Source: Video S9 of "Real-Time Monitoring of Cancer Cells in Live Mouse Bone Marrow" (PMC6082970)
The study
The authors set up two-photon imaging windows in living, anaesthetised mice, one over skull (calvarial) bone marrow and one over a femur graft placed under the back skin, to watch cancer cells in bone marrow.

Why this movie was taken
It is one of three recordings, at 1, 24 and 144 h after intravenous injection of the chemotherapy drug gemcitabine; this is the 144 h one, in calvarial marrow. Host cells carrying CX3CR1-GFP (monocytes and macrophages) are green; MCF7 human breast cancer cells expressing RFP are red. The paper does not say what yellow objects are. Single panel; the printed clock runs from 0 to about 58 min, roughly one frame per minute. Scale bar 50 µm.

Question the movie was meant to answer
At this time after the drug, what are the number, arrangement and movement of the green host cells and the red cancer cells in the marrow?

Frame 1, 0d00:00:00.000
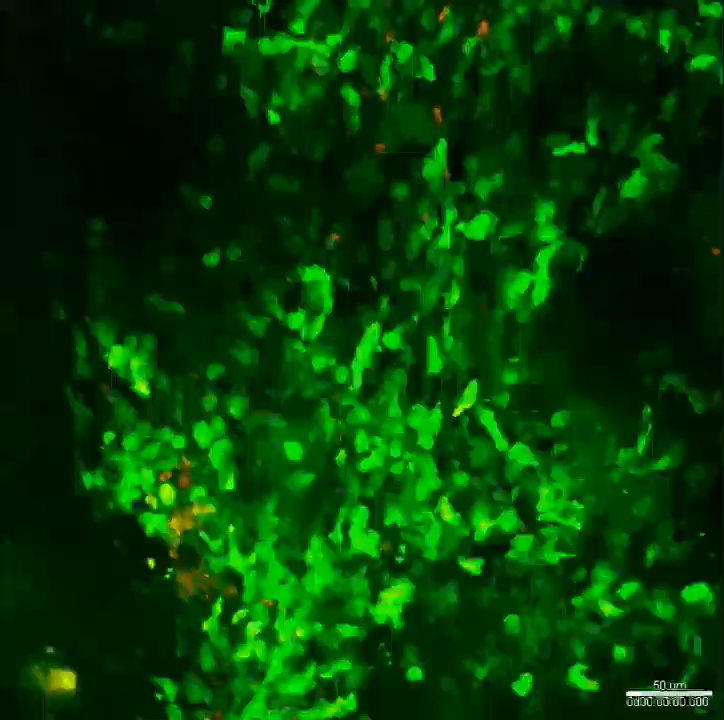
Calvarial marrow is soft blood-forming tissue packed between bone and threaded by thin-walled sinusoids. Its CX3CR1-GFP cells are monocytes, which arise here from dividing progenitors and leave through the sinusoids, and macrophages, which mostly stay and engulf dying cells. RFP marks the human MCF7 cancer cells. Gemcitabine is a nucleoside analogue that stalls DNA synthesis, so it hits dividing tumour cells and dividing marrow progenitors alike; after such drugs, mouse myeloid cells generally fall and then rebound within days. At 144 h, the hour of recording asks which cells remain and whether they move.

Host myeloid cells now dominate the marrow. Hundreds of CX3CR1-GFP cells crowd it, some rounded and monocyte-like, others elongated or branched, as macrophages or crawling cells would be. That fits a recovered or expanded population, but one time point cannot show it. The cell-free regions are probably bone or vessel lumens. RFP is sparse: scattered specks, many smaller than an intact MCF7 cell, and one patch at the edge of a dense myeloid cluster. These may be surviving cells partly out of plane, or debris. Where both signals coincide, macrophages may have engulfed tumour material, though overlap in depth or autofluorescence could look the same.

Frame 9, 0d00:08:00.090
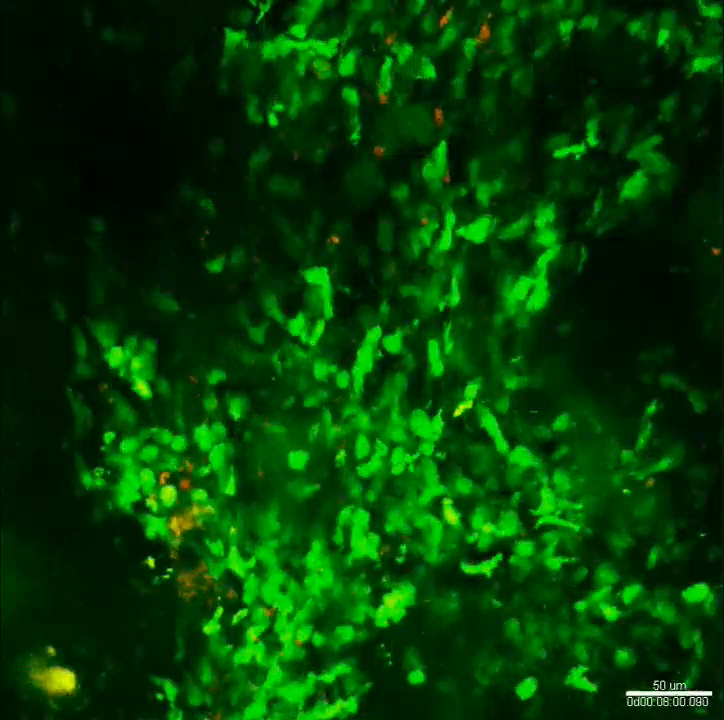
Most of the CX3CR1-GFP population holds its ground over these eight minutes. The large clusters and the long, spindle-like cells stay put, as expected of resident macrophages or of monocytes retained in the marrow. In mouse marrow generally, CXCR4 and adhesion molecules help hold monocytes in place, and a shift in those signals releases them into sinusoids; neither is reported here.

Staying put does not mean being inactive. Beside a dark gap in the lower-central marrow, one compact myeloid cell gradually stretches into a curved strip, from roughly 15 to 25 µm, with little net travel. This is probably actin-driven spreading or probing, perhaps along a vessel wall, though a slight focus shift could contribute. The picture sharpens over the interval, so smaller outline changes are unreliable.

The RFP specks and the patch beside the myeloid cluster barely move. That fits lodged tumour cells, debris or material held inside stationary macrophages, and does not separate them.

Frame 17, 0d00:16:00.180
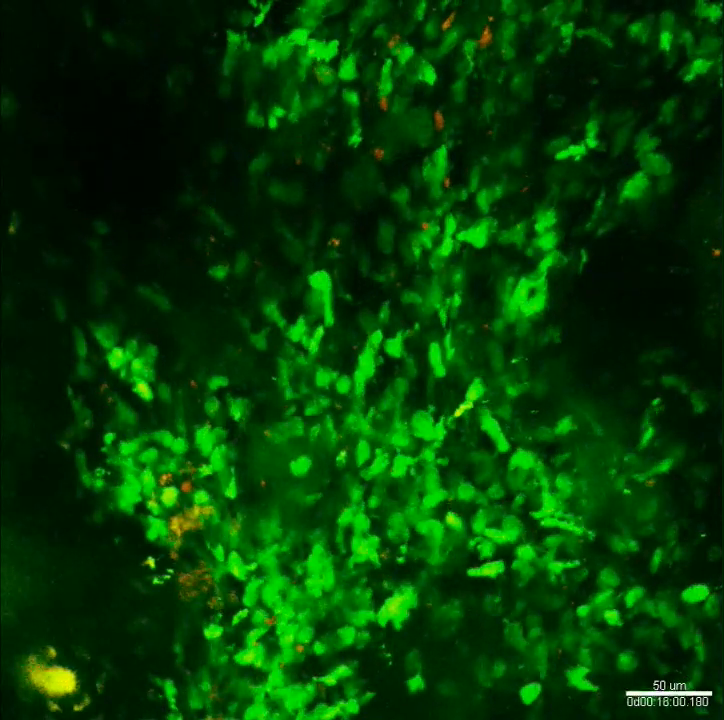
Individual CX3CR1-GFP cells keep remodelling without leaving their sites. The myeloid cell that had stretched into a curved strip beside the lower-central gap now draws in its irregular ends and thickens into a smoother bar, moving only a few micrometres. Just above it, rounded neighbours give way to a flatter, elongated profile. Extension followed by retraction fits actin-driven probing better than sustained spreading or directed migration, though cells tilting through the optical plane could contribute.

A nearby spindle-shaped cell with mixed signal shortens from roughly 16 to 10 µm, by rounding up or by partly leaving the plane. Farther up, another mixed-signal cell now reaches a fine process toward a rounded myeloid neighbour; contact is possible but not resolved.

The RFP specks and patch keep their arrangement, and their slight common shift is tissue drift. No tumour cell is seen crawling, dividing or being engulfed.

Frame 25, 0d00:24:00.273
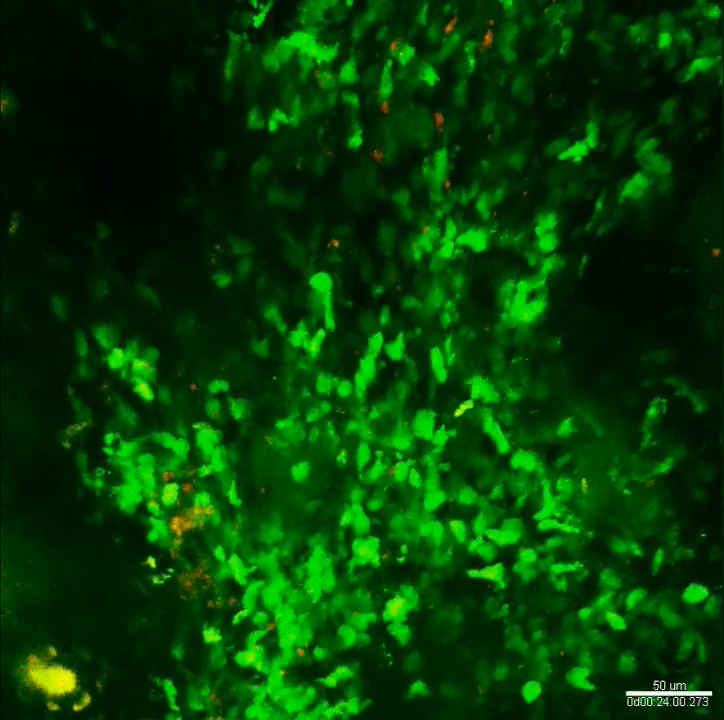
Myeloid cells are changing shape faster than they are relocating, and the clearest case is below the lower-central marrow. There, a compact CX3CR1-GFP aggregate sends out a process roughly 10–15 µm long within about three minutes; by 24 minutes it has shortened and thickened into a rounded lobe. This could be one cell protruding and then pulling in, or a second cell squeezing out from the group; their borders are not resolved.

The bar-shaped cell beside the dark gap widens at one end into a wedge while its other end stays put. So its earlier retraction was not a final withdrawal: it is probably cycling actin protrusion and contraction while anchored.

Higher up, the myeloid cell next to the mixed-signal streak draws its body away and broadens, leaving the streak in place. If they were touching, the contact was brief, and no engulfment followed.

The RFP specks and patch stay lodged, with no visible tumour-cell migration or division.

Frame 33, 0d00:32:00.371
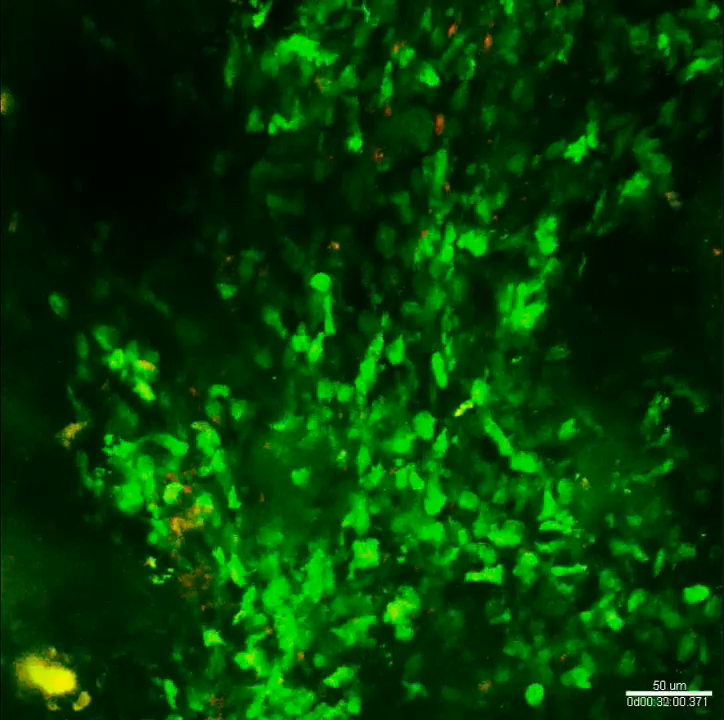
Anchored myeloid cells keep reshaping, and some now change how they meet their neighbours. The CX3CR1-GFP cell beside the mixed-signal streak narrows from a broad body into an upright column, while the streak's upper end again reaches its edge. The separation noted at 24 minutes was therefore not final. Repeated touching would suit a macrophage sampling its surroundings, but the streak is not taken up, and overlap in depth remains possible. Just below, an elongated myeloid cell extends its lower end by several micrometres and closes most of the gap to a rounded neighbour.

The wedge-shaped cell by the dark gap thickens its pointed end and becomes blockier without leaving, as expected of continued local protrusion and contraction.

Several faint mixed-signal cells and specks brighten at separate marrow edges, more likely through a small focus shift than new reporter expression or arriving tumour cells. The established RFP specks and patch stay lodged, with no resolved tumour-cell migration or division.

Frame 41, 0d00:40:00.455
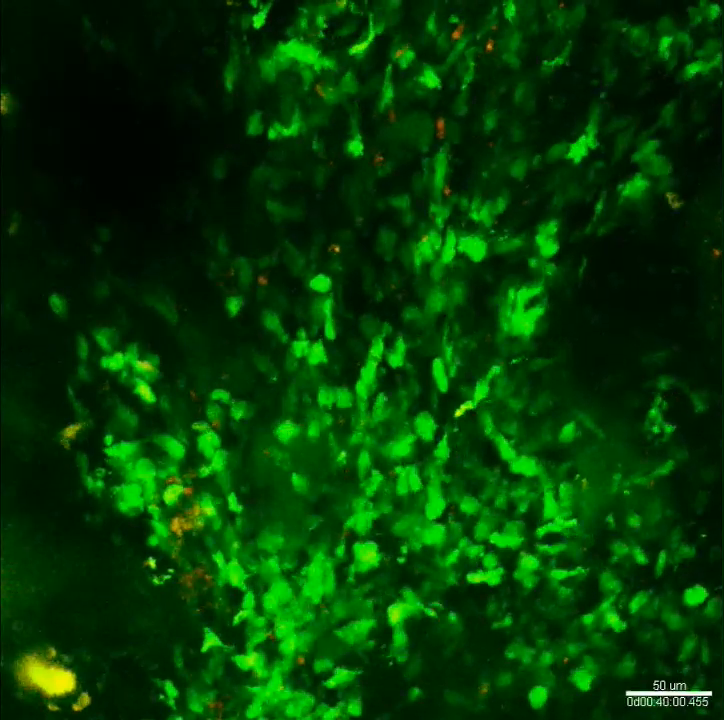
Some myeloid cells now begin to travel as well as reshape. Beside the upper cluster, a CX3CR1-GFP cell appears at about 32 min as a thin curved process; it lengthens to roughly 25 µm and its leading end swells into a cell body by 40 min, as when a crawling cell flows into its own protrusion. Entry from another depth could contribute. In sparse marrow below, a second myeloid cell that has edged one way since the start now moves about 1 µm/min, while a neighbour about 40 µm away stays still. RFP specks behind it advance too, so it may drag material or the local tissue may shift.

The compact aggregate sends a second process, roughly 10–15 µm, along the dark gap from about 36 min. By 38 to 41 min it lies across an RFP speck only a few micrometres wide. Contact is plausible, though overlap in depth is not excluded.

The column beside the mixed-signal streak pushes a narrow process away from it, until cell and streak form an almost continuous strand about 35 µm long. The unmoving streak may therefore be the anchored end of this cell. The blocky cell above the gap turns lobed without shortening. The main RFP deposits stay lodged.

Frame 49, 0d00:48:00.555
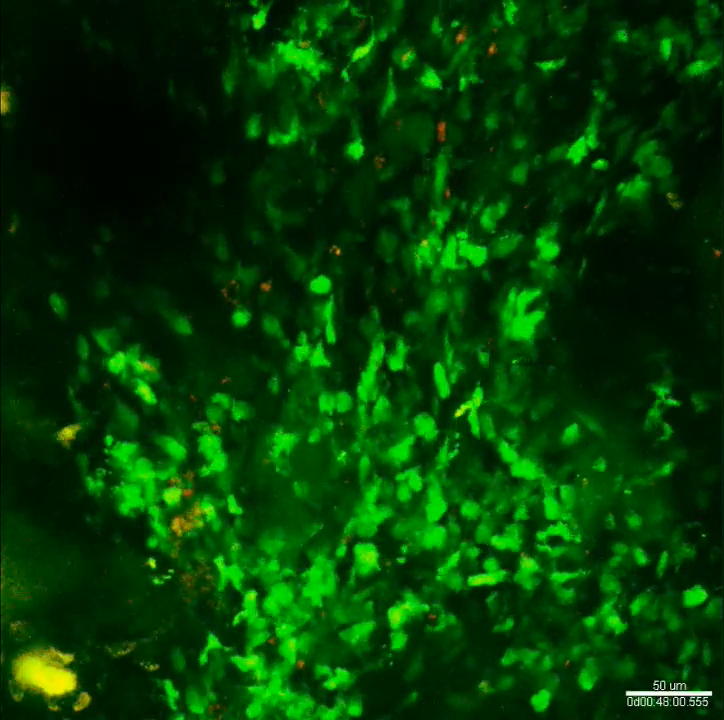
Myeloid cells reach toward RFP specks without visibly taking them up. The aggregate by the gap draws its sideways process off the speck it had covered, and the speck reappears in the same place within a few minutes with fine CX3CR1-GFP arcs around it. So it had been overlain, not engulfed. Farther off, a rounded cell spreads toward a dimmer ragged neighbour and another RFP speck: the two profiles merge by about 45 min, lengthening from 16 to 26 µm, and the gap to the speck narrows from roughly 5 to 2 µm. The growing area suits spreading better than damage.

Beside the upper cluster, the newly gathered spindle holds its body in place but sends a hair-thin process ahead; its tip swells into a small bulb by 48 min. That could be a first step of squeezing forward. The slow cell in sparse marrow keeps moving at about 1 µm/min.

The long process leading away from the mixed-signal streak pulls back, and a side branch grows about 15–20 µm the other way, leaving a forked cell around the unmoving streak. Withdrawing one arm while extending another would suit macrophage-like sampling. Just below, another cell thins into a beaded strand. The main RFP deposits stay lodged; weaker ones fade or appear, probably with focus.

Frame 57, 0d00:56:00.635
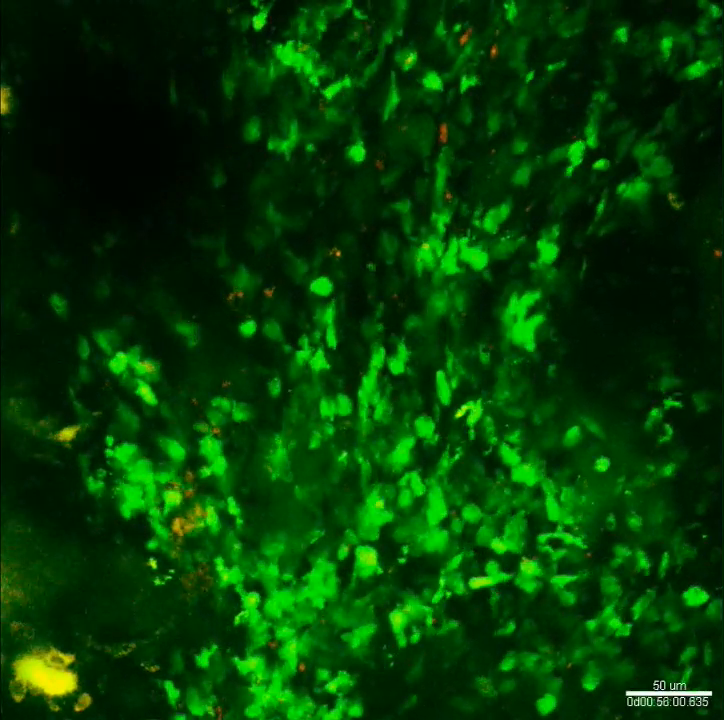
One CX3CR1-GFP cell relocates by flowing through a thin neck. Beside the upper cluster, the spindle's body empties between about 48 and 54 min while the bulb at the end of its fine process fills; most of the GFP lost behind reappears ahead. The body advances about 26 µm, near 3 µm/min. The connecting thread and matched transfer fit one cell squeezing through a narrow space, as amoeboid leukocytes do in other tissues, better than one cell leaving the plane while another enters. Whether a vessel wall or stroma forms the narrow point is not shown.

Two myeloid cells now meet RFP specks more closely. The outlying cell that had spread stays essentially whole, with a mottled edge, and its margin overlaps its speck from about 52 min. The aggregate's process thickens and hooks alongside the other speck from about 49 min. Sampling or early engulfment would both fit, but neither speck is drawn into a cell body.

The forked cell pulls in both arms within about four minutes and stays compact against the mixed-signal streak. The beaded strand below becomes a continuous, branched process, which weakens fragment shedding. Near the bar-shaped mixed-signal cell, another cell puts out a knobbly process. The RFP patch and main specks shift only with the tissue.

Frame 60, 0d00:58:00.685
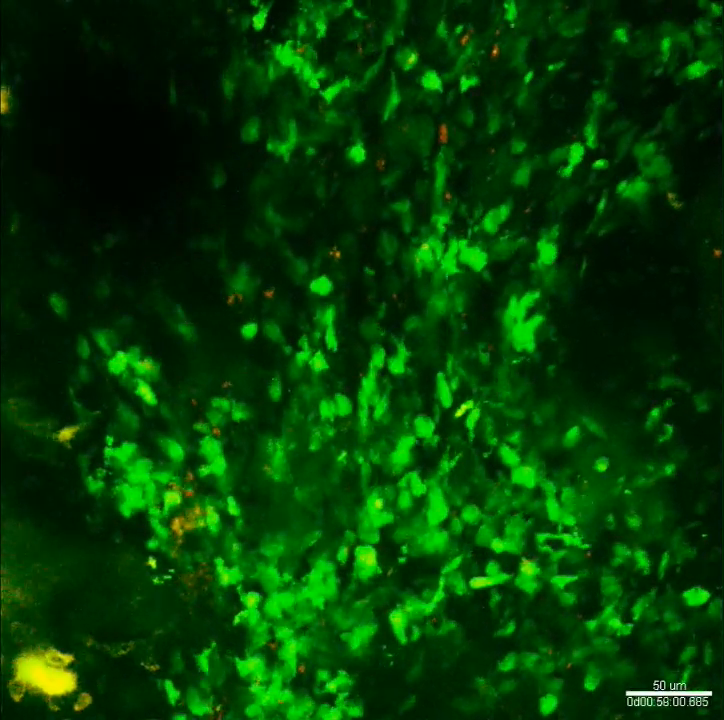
Two neighbouring myeloid bodies become linked by a continuous strand. Beside the bar-shaped mixed-signal cell, the knobbly CX3CR1-GFP process fills out within about a minute into a smooth strand roughly 20 µm long, joining a spindle-shaped cell to the aggregate by the dark gap, and it persists to the end. This could be a protrusion reaching a neighbour or one cell stretching between them; membrane borders are not resolved, and a process settling into focus would also look fast. As the strand joins, the aggregate's hooked process disappears from beside its RFP speck and the speck stays put, so no uptake is completed there.

The formerly forked cell narrows into a spindle, and a thin dark gap now separates it from the mixed-signal streak. That weakens my reading of the streak as its anchored end: two adjacent cells again fit as well.

The cell that squeezed past the upper cluster keeps its new place, and the slow one in sparse marrow has now covered nearly 40 µm since the start. Over the hour, then, most myeloid cells reshaped in place and few travelled, while the sparse RFP patch and main specks stayed lodged. Whether these contain living MCF7 cells remains unresolved, as does gemcitabine's part in this pattern.

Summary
Calvarial marrow makes monocytes and houses macrophages between bone and thin-walled sinusoids. At 144 h after gemcitabine, hundreds of CX3CR1-GFP cells crowd this marrow, while RFP is limited to specks, mostly about 4 µm across, and a patch beside a dense myeloid cluster. Over the hour, most myeloid cells held their sites but kept changing shape, probably through local actin assembly and contraction.

From 0 to 24 min, a cell by the dark gap stretched, thickened and became a wedge. An aggregate nearby protruded by 24 min, then laid a side process across an RFP speck at 38–41 min, drew back, hooked beside it from 49 min and left it by 57 min. A cell beside a mixed-signal streak extended one arm by 40 min, forked by 48 min and was compact by 56 min. A strand joined two bodies at 56–58 min.

Two myeloid cells appeared to travel. One crept nearly 40 µm over the hour. Another entered view at about 32 min and relocated about 26 µm through a thin neck by 54 min. Main RFP deposits moved only with the tissue, though the patch's lower part faded and weaker specks changed.

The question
The movie answers partly. Host cells are abundant throughout, clustered near the RFP patch and more scattered elsewhere, against sparse RFP. Host movement is mainly reshaping in place, with a small minority of travelling cells. The main RFP material shows no clear migration or division, but some weak specks changed with possible focus drift.

Exact numbers are not available because cells overlap and the plane shifts. The RFP may mark living MCF7 cells, debris or engulfed material; most specks look too small for intact cells. GFP signal covers roughly 21–25% of this field and about 6–10% of the companion 1 and 24 h fields. Because fields and display settings may differ and there is no untreated control, that does not show what gemcitabine changed. In mice given another drug, cyclophosphamide, marrow monocytes were depleted by day 2 and rebounded by day 7 [PMC13232731], which would suit this crowded marrow but is not tested here.

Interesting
1. Beside the upper cluster, a CX3CR1-GFP cell empties its rear body through a fine thread into a growing front (48–54 min, about 3 µm/min). This is probably one cell squeezing through a narrow space; confidence is moderate to high because the loss behind accompanies the gain ahead. The slow crawler (0.7 µm/min on average, fastest near 40 min) is less certain, because RFP specks behind it moved too: it may drag them, or local tissue may shift. 3D tracking with labelled vessels and bone would test both.

2. Myeloid cells reach RFP specks: the aggregate's process twice, and an outlying cell whose margin overlaps a speck from about 52 min. Close approach is fairly certain; contact and engulfment are not, because depth is unresolved and no speck is drawn into a cell body. A membrane dye, z-stacks and a lysosomal marker would separate sampling from uptake, and would also show who owns the mixed-signal streak.

3. A large mixed-signal body at the marrow margin widens from roughly 20 to 44 µm, and others appear nearby by 32 min. The companion 24 h recording shows a similar, larger spread within an hour, so this is not unique to 144 h. Focus drift into autofluorescent tissue or light damage is more likely than arriving cells. Spectral imaging, unlabelled mice and lower laser power would help.

